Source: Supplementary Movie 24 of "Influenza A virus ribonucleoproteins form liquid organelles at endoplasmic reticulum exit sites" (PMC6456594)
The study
Influenza A has eight RNA segments, each packed with nucleoprotein (NP) and polymerase into a viral ribonucleoprotein (vRNP). In infected cells, vRNPs gather in cytosolic spots called viral inclusions. The authors film tagged vRNPs in living cells to study the nature of these inclusions.

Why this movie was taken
It belongs to the basic description of inclusions in the GFP-NP/PR8 system, where cells are transfected with GFP-NP and infected with PR8 virus at the same time, so that vRNPs incorporate GFP-NP. Its own description was not available; from the text and the printed clock, these are probably A549 cells about 16 h after infection (MOI 5), with no drug. One grayscale panel; white is presumably GFP-NP signal. There are 22 frames, about 4.8 s apart; the printed clock runs from 3 min 18.7 s to 4 min 59.8 s. Scale bar 7.5 µm.

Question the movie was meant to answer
How do individual GFP-NP-labelled inclusions in the cytoplasm behave over seconds to minutes, in position, shape, size and brightness, and in relation to one another?

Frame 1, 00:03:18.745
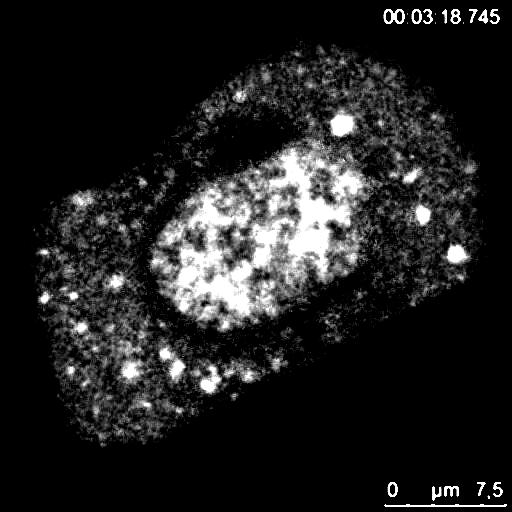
This cell is both making and exporting influenza genome: GFP-NP fills the nucleus in a coarse, patchy pattern, and separate bright inclusions sit in a dimmer cytosol. From other work, vRNPs are built in the nucleus, where the viral polymerase copies each segment and NP coats the RNA. They leave through nuclear pores by CRM1-dependent export and bind Rab11 on recycling-endosome membranes. There they collect into inclusions, thought to be where the eight different segments meet before reaching the budding sites at the plasma membrane. GFP-NP reports NP, so the nuclear and diffuse cytosolic signal may include NP not yet bound to RNA.

The inclusions already vary in size. On one side of the nucleus lie a few large, compact ones, the biggest about 1.4 µm across and roughly round, along with a smaller elongated one. On the opposite side many smaller spots are scattered, some crowded together below the nucleus near the cell edge. A dark pocket against the nucleus excludes NP, probably an organelle or vacuole.

Rounded shapes would suit liquid-like condensates, but solid aggregates or membrane-bound clusters can look round too, and the brightest are saturated. The movie's test is dynamic: whether inclusions deform, meet, fuse and relax, split, or simply travel.

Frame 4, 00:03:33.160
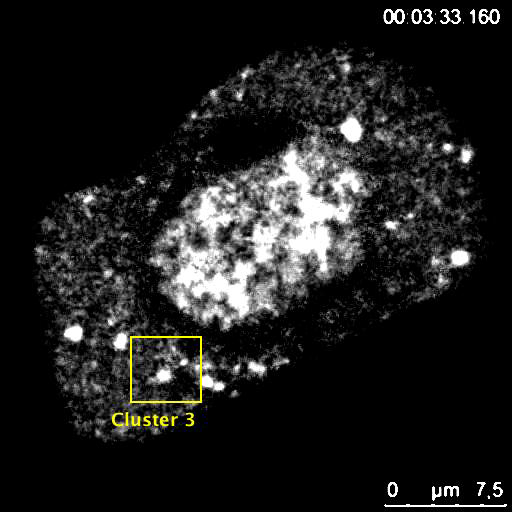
The inclusions are mobile and change shape within seconds, while the NP-filled nucleus barely changes. The crowded group below the nucleus rearranges most: its separate spots first become irregular, partly joined bodies, and one interval later they appear as a compact inclusion with a small neighbour, beside a touching pair. This suggests contact, deformation and perhaps splitting, but at 4.8 s spacing I cannot tell which spot became which. The authors now mark this compact inclusion as Cluster 3.

Mobility is uneven. One inclusion to its left shifted about 2 µm, mostly in a single interval, while the large one beside the nucleus moved well under 1 µm. Such bursts would fit brief transport of Rab11-associated vRNPs along microtubules, though neither is labelled here. The inclusion near the opposite cell edge became irregular, then compact again, as a soft body might. Another on that side faded from view, which could mean dispersal or simply leaving the focal plane.

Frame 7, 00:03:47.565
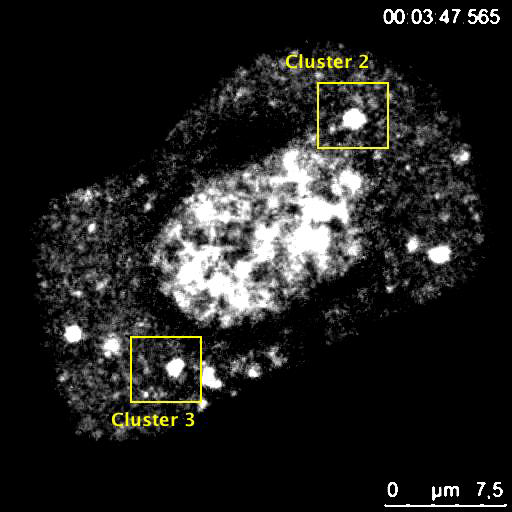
Two inclusions in Cluster 3 appear to fuse and then relax, which is the strongest sign so far that vRNP inclusions behave like liquid. At 3:38 two spots of similar size lie almost touching. By 3:43 they are one elongated body, and by 3:48 it has become a compact, rounder inclusion about 1 µm across. Surface tension would round a merged droplet this way, whereas stuck solid particles should keep a two-lobed outline. Overlap in depth or rotation of an elongated body could look similar, and saturation prevents checking whether the material adds up. Next to it, the touching pair is already one elongated body by 3:43, and at 3:48 a third, separate spot joins it to make one bent, irregular body.

In Cluster 2, the large inclusion alternates between taller and wider outlines, again suggesting a deformable body. A small spot appears beside it at 3:43 and is fainter at 3:48. It may have split off or entered the focal plane; neither origin is resolved. Near the opposite cell edge, a large inclusion travels inward by about 1.2 µm, perhaps carried by transport.

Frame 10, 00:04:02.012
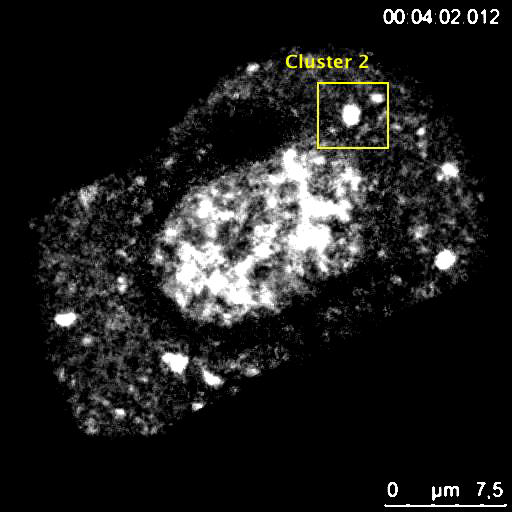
The Cluster 2 inclusion may first absorb a neighbour and then divide, the counterpart of the fusion seen in Cluster 3. By 3:52 the small spot beside it is gone and the inclusion is round and about a fifth larger, more than that spot alone could supply, so focus probably contributes. At 3:57 it draws out a tapered tail, and by 4:02 it is compact again, with a footprint about 30% smaller and a separate spot about 1.9 µm away. A soft, cohesive body pulled from one side would stretch and pinch this way, and a motor acting on Rab11 membrane could do the pulling, but that is a guess. The spot lies well off the tail's axis, and the inclusion was just as small at 3:43, so a passing inclusion remains possible.

Beside Cluster 3, the irregular body I described as joined resolves into two at 3:52, so that contact was not a lasting fusion. At 3:57 its smaller piece lies between the two larger inclusions, while the Cluster 3 inclusion has already grown. By 4:02 the piece is no longer separate and the Cluster 3 inclusion has become lobed without growing further. Its growth therefore came before the piece disappeared and does not show absorption; the piece may have docked or left focus.

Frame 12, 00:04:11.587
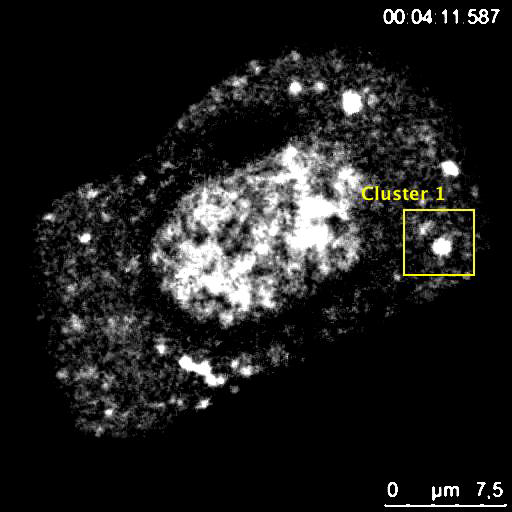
The Cluster 3 region shows inclusions exchanging partners within seconds. By 4:07 the lobed inclusion has become more compact, with a small spot beside it, and a faint spot again lies in the gap where the small piece was seen at 3:57, so that piece was probably not absorbed. By 4:12 the spot beside it is about 1.7 µm away, while the larger body, something in the gap and the other neighbour lie end to end in a knobbly chain roughly 3 µm long. Shedding followed by docking is the simplest reading. The lobes have not merged, so this is contact, not yet fusion. Such linear alignment could reflect pulling along a shared cytoskeletal track, but that is a guess.

In Cluster 1, the inclusion stretches at 4:07 and is compact again by 4:12, after moving about 0.8 µm, as a cohesive, deformable body would. The faint spot near it was already nearby at 4:02, so this is not clear fission. Cluster 2's separate spot fades while the main inclusion looks larger; re-fusion or a focus change could explain both.

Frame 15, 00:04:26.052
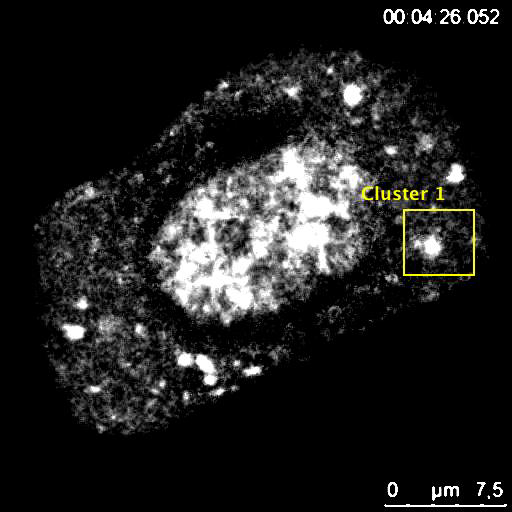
Contact between inclusions has different outcomes within seconds. In Cluster 1, a small inclusion stays separate, 1.6-1.8 µm from the main one, at 4:16 and 4:21. By 4:26 it is no longer resolved, and the main inclusion has shifted about 0.6 µm toward it and carries a dim shoulder on that side. This could be early fusion, but the main body is not clearly larger, so the satellite may have dimmed or left focus instead.

Beside Cluster 3, the chain comes apart by 4:16 into a round inclusion and a lobed group, which by 4:26 is an elongated body closely abutting a round one. The chain was therefore reversible docking, showing that touching does not commit vRNP inclusions to merge.

Near the far cell edge, a large inclusion appears at 4:21 beside a dimmer one. By 4:26 there is a bright elongated body with a small neighbour. Arrival and merging are possible, but so is focal movement plus transport, since identities cannot be tracked across these gaps.

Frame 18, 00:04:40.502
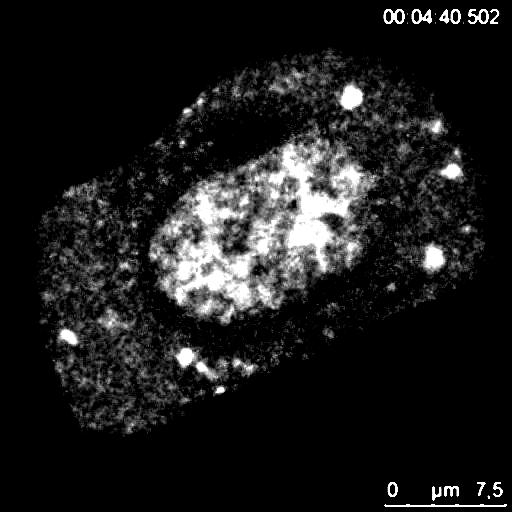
The Cluster 1 inclusion may have completed its merger: the shoulder seen at 4:26 is gone by 4:31, leaving one compact body, and no satellite reappears in these frames. The inclusion looks larger only at 4:40, however, so a focus change could explain the growth, and fusion is favoured rather than shown.

Shape recovery is clearer in the Cluster 2 inclusion, which is still the large body beyond the dark pocket. It is round at 4:31, stretches to about 1.9 µm at 4:36 while its centre shifts about 1 µm, and is rounder again at 4:40. A cohesive body rounding up under surface tension would recover this fast. Its footprint also grew by nearly a third on stretching and stayed larger afterwards, so it may have taken in an unseen small neighbour, or come into better focus.

Near the opposite cell edge, the elongated inclusion becomes round as its neighbour disappears at 4:31, another possible fusion, then shifts about 1 µm and elongates again by 4:40. Beside Cluster 3, the docked bodies give way to one round inclusion and a dim, thin chain. Small spots vanish in several regions, so some losses are probably movement out of focus rather than merging.

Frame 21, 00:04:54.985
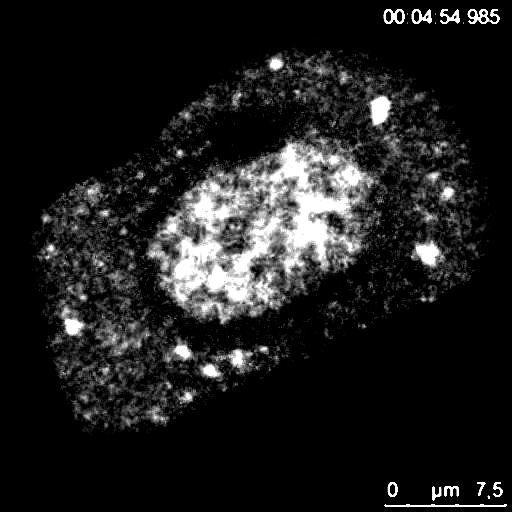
Transport and shape change now appear together. The Cluster 2 inclusion barely moves until 4:45, jumps about 1.8 µm by 4:50, then stops. It is elongated on arrival and still elongated and tapered at 4:55, so it does not always round up within one interval as it did by 4:40. A motor on Rab11 membrane may still be pulling it, though it could also be an unresolved pair. The smaller inclusion farther along this side makes its own 1.4 µm step by 4:50, so the bursts are not whole-cell drift.

Cluster 1 changes too. At 4:45 its inclusion has shifted about 1 µm and its footprint is about a third smaller, with a small spot 2 µm away. By 4:50 the spot is gone, and by 4:55 the inclusion is large and elongated again. Shedding and re-fusion would fit, as would movement through focus, and this warns against calling the earlier merger final.

Nearer Cluster 3, the round inclusion shrinks by 4:50 as the dim chain resolves into a row of spots; by 4:55 there are fewer, larger ones. Splitting followed by coalescence fits, but so does movement through focus. A bright inclusion at the cell edge beyond the pocket has no visible parent, so it was probably carried into view.

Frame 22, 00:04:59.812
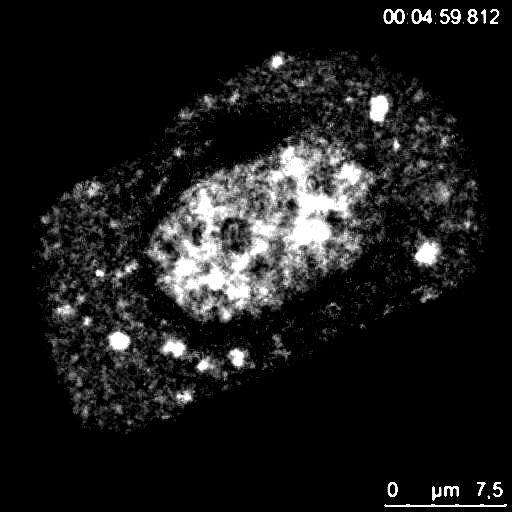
The vRNP inclusions end the movie still in motion. Near the cell edge farthest from the Cluster 1 and 2 inclusions, a bright inclusion is replaced by a rounder one about 3 µm nearer the nucleus. If they are the same body, it averaged about 0.65 µm/s, within reach of microtubule motors: elsewhere vRNP spots move intermittently along microtubules at about 1.45 µm/s on average during each run (PMC3120830). Its round shape on arrival would show that travel need not leave an inclusion stretched.

Below the nucleus, one inclusion becomes two-lobed and about 1.4 µm long as its neighbour shrinks. That could be a new docking, an early fusion or a transfer of material, and no later frame decides. NP-poor gaps in the nucleus look sharper, but nuclear contrast has alternated in this way from frame to frame throughout, so this is not a late change in the nucleus.

The Cluster 2 inclusion has lost its taper but remains oblong, so its recovery is incomplete. Overall, the movie supports mobile, deformable inclusions with reversible contacts; fusion and fission are likely, but not every case is proven.

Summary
An influenza-infected cell builds vRNPs in its nucleus and exports them. From other work, they then bind Rab11 membranes and gather into inclusions where different genome segments may meet; these inclusions are not enclosed by a membrane but hold Rab11 vesicles inside (PMC10695400). Here GFP-NP marked a persistently NP-rich nucleus and mobile cytosolic inclusions, though GFP-NP alone cannot distinguish vRNPs from free NP.

In Cluster 3, two touching inclusions became one elongated, then compact body (3:38-3:48), probably by fusion. The Cluster 2 inclusion, beyond the dark pocket, drew out a tail and a separate spot appeared (3:52-4:02), possibly by fission, although the spot lay off the tail's axis. The same inclusion later stretched and became rounder (4:31-4:40), jumped about 1.8 µm (4:45-4:50) and remained oblong at the end. Inclusions beside Cluster 3 docked in a chain by 4:12 and were apart by 4:16, so contact was reversible. Cluster 1 possibly absorbed a neighbour (4:21-4:31), but looked smaller beside a separate spot at 4:45 and was large and alone again by 4:55. Surface tension probably rounds these bodies while motors pull them, but neither force was measured.

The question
The movie answers partly. Over seconds, inclusions alternate between small shifts, typically 0.4-0.5 µm per 4.8 s interval, and steps of 1-2 µm, clearest at 4:45-4:50. They deform and can recover a rounder shape, clearest at 4:31-4:40. They also touch and separate without merging (4:07-4:16). Fusion is best supported at 3:38-3:48 and fission, more weakly, at 3:52-4:02, but each rests on about three frames. Size and brightness are poorly answered: the brightest inclusions are saturated, their footprints rise and fall by a fifth or more even without visible partners, and small spots may disappear by leaving focus. The 4.8 s interval also breaks identities in crowded regions. The behaviour fits liquid-like inclusions but does not exclude soft membrane clusters.

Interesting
First, a NP-poor zone borders much of the nucleus, including the large dark pocket, and persists throughout. Organelles such as ER or a vacuole may exclude NP there, so exported vRNPs would have to cross or skirt it. I am confident of the zone, not its identity. ER, lysosome and membrane markers would test this.

Second, the large inclusions of Clusters 1 and 2 seem to persist, while the smaller, crowded ones on the opposite side keep changing partners. The difference in speed is modest: typical steps are about 0.4 µm for the two large bodies and 0.5 µm for a bright inclusion near the opposite edge, and Cluster 2 itself can jump 1.8 µm. So size alone probably does not set movement, and crowding, local tracks or Rab11 membranes may matter more. In other work, nocodazole leaves inclusions larger and with little motility (PMC10695400), and they also move little in this study's nocodazole-treated cell, which favours microtubule transport as the source of the jumps. My confidence is moderate, because focus favours large bodies. Fast volumetric tracking with labelled microtubules and Rab11 would separate these.

Third, rounded NP-poor areas inside the nucleus may be nucleoli or dense chromatin. Confidence is low. They look sharper at 4:59, but nuclear contrast alternates from frame to frame throughout, so this is an imaging effect rather than a change in the nucleus. Fibrillarin and DNA labels in z-stacks would identify them.

